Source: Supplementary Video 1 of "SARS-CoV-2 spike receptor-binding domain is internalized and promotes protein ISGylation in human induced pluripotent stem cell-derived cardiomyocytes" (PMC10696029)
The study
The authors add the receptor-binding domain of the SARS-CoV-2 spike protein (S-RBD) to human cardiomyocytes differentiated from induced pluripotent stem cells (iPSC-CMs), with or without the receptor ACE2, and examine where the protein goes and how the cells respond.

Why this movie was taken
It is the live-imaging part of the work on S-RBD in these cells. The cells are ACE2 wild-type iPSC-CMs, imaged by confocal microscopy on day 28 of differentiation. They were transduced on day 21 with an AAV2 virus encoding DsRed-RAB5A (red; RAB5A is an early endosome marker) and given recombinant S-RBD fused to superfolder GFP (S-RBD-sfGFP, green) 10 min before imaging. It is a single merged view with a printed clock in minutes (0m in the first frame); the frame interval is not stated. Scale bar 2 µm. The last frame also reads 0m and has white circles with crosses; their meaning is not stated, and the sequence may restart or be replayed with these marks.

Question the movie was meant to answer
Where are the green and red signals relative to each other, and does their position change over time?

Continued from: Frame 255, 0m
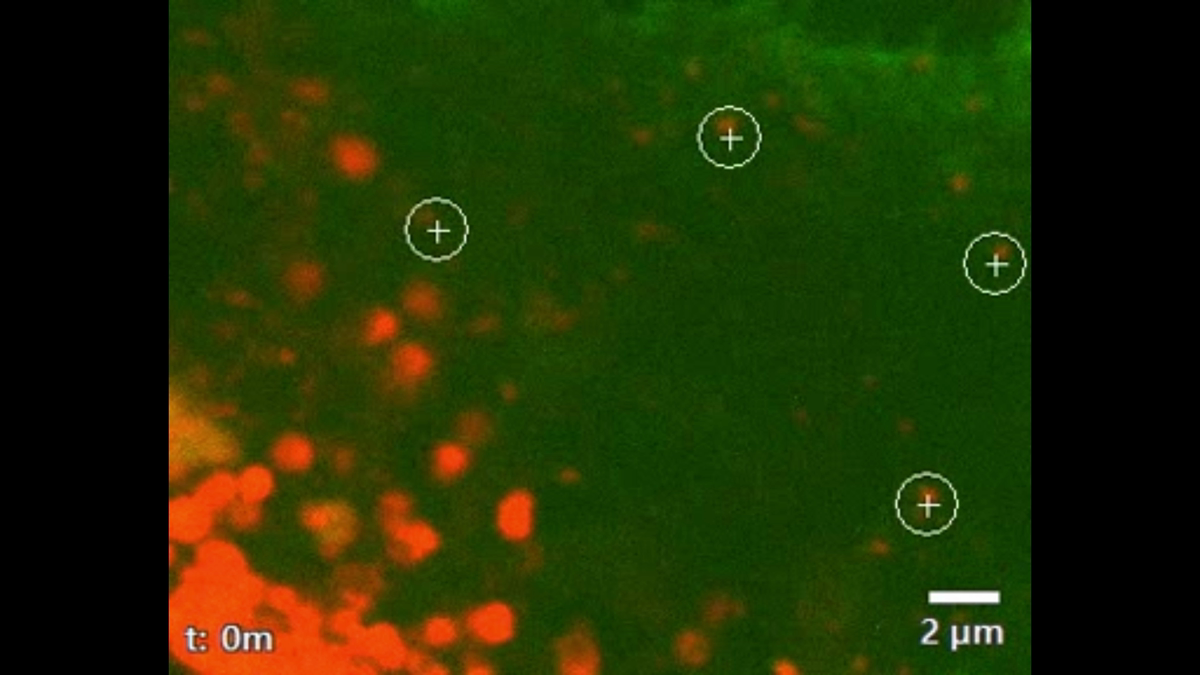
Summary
In this iPSC-derived cardiomyocyte, S-RBD builds up first and most strongly at the cell margin, probably on surface membrane, while little of it joins the RAB5A endosomes. ACE2 can bind S-RBD at the surface, and endocytosis could then deliver it to early endosomes, where RAB5A organises fusion and sorting. In gastric cancer cells the RBD is taken up by both clathrin-dependent and clathrin-independent routes when ACE2 is present (PMC8297935). At 0m S-RBD is a weak haze, no stronger over the cytoplasm than beyond the margin. By 5–10m it coats a scalloped margin with slender processes; the space beyond brightens too, so part of the early rise is overall signal level. Two mixed patches beside the RAB5A cluster gain S-RBD by 5–10m and then level off. From 25m a mottled S-RBD zone spreads behind the margin and resolves into small spots by 50m.

Most large RAB5A bodies never gain distinct S-RBD and drift together by 2–3 µm. Outer puncta move further, toward the cluster side; their graded shifts at 50m favour local deformation, though uneven movement earlier leaves motor transport possible. Contacts between large bodies at 20m and 45m come apart without fusion. After the final 50m view the same recording is replayed with four endosomes marked and followed.

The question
The movie answers this partly. S-RBD and RAB5A stay largely apart: S-RBD lines the margin, and RAB5A fills the cluster and large bodies. Overlap is limited to the patches beside the cluster and a few small puncta. The marks in the replay trace four RAB5A endosomes from 0m to 50m. The one nearest the margin carries both signals from 5m in most later views, and the faint one nearest the large bodies does so intermittently, most clearly at 10m and from 40m. The third becomes the elongated pair with clear S-RBD at 35–45m, then the RAB5A-rich crescent at 50m. The fourth is mainly RAB5A with weak S-RBD, strongest around 20–25m. A separate spot just behind the margin carries both from 35m to 50m. Positions do change: beyond the shared drift, the marked endosomes move about 0.7, 1.2, 4 and 6 µm, more the farther they start from the cluster side. No vesicle is caught entering, and signal-level changes, focus shifts and five-minute sampling leave uptake into early endosomes plausible but unproven.

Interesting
The margin may be retracting. It shifts by about 1–1.7 µm between 10m and 50m, but large RAB5A bodies move the same way by 2 µm or more, so much of this is whole-cell or stage displacement. One process gives better evidence: from 25m to 40m its tip stays almost still while its base recedes by about 0.5 µm, as a retraction fibre anchored at its tip would. Its earlier lengthening, around 20–25m, could be outward growth or refocusing. I am moderately sure. Substrate landmarks, a membrane dye and cells without S-RBD would test it, and whether S-RBD is the cause.

RAB5A compartments seem to differ in cargo access: small puncta sometimes gain S-RBD, while large bodies do not. The large ones may be overexpression products or poorly supplied by new endocytosis. I am moderately sure of the pattern, but not of the cause. Labelled transferrin, endogenous RAB5A staining and EEA1 would help.

The patches beside the cluster are already mixed at 0m. After 10–20m their S-RBD stays nearly level while their signal in the RAB5A channel falls, although separate, unsaturated RAB5A bodies do not fade steadily. They could be maturing endosomes losing RAB5A, a lysosomal store, autofluorescent lipofuscin that bleaches, or bodies slipping out of focus. My confidence is low. Imaging before S-RBD is added, LAMP1 labelling, sfGFP alone and ACE2-knockout cells would separate these.

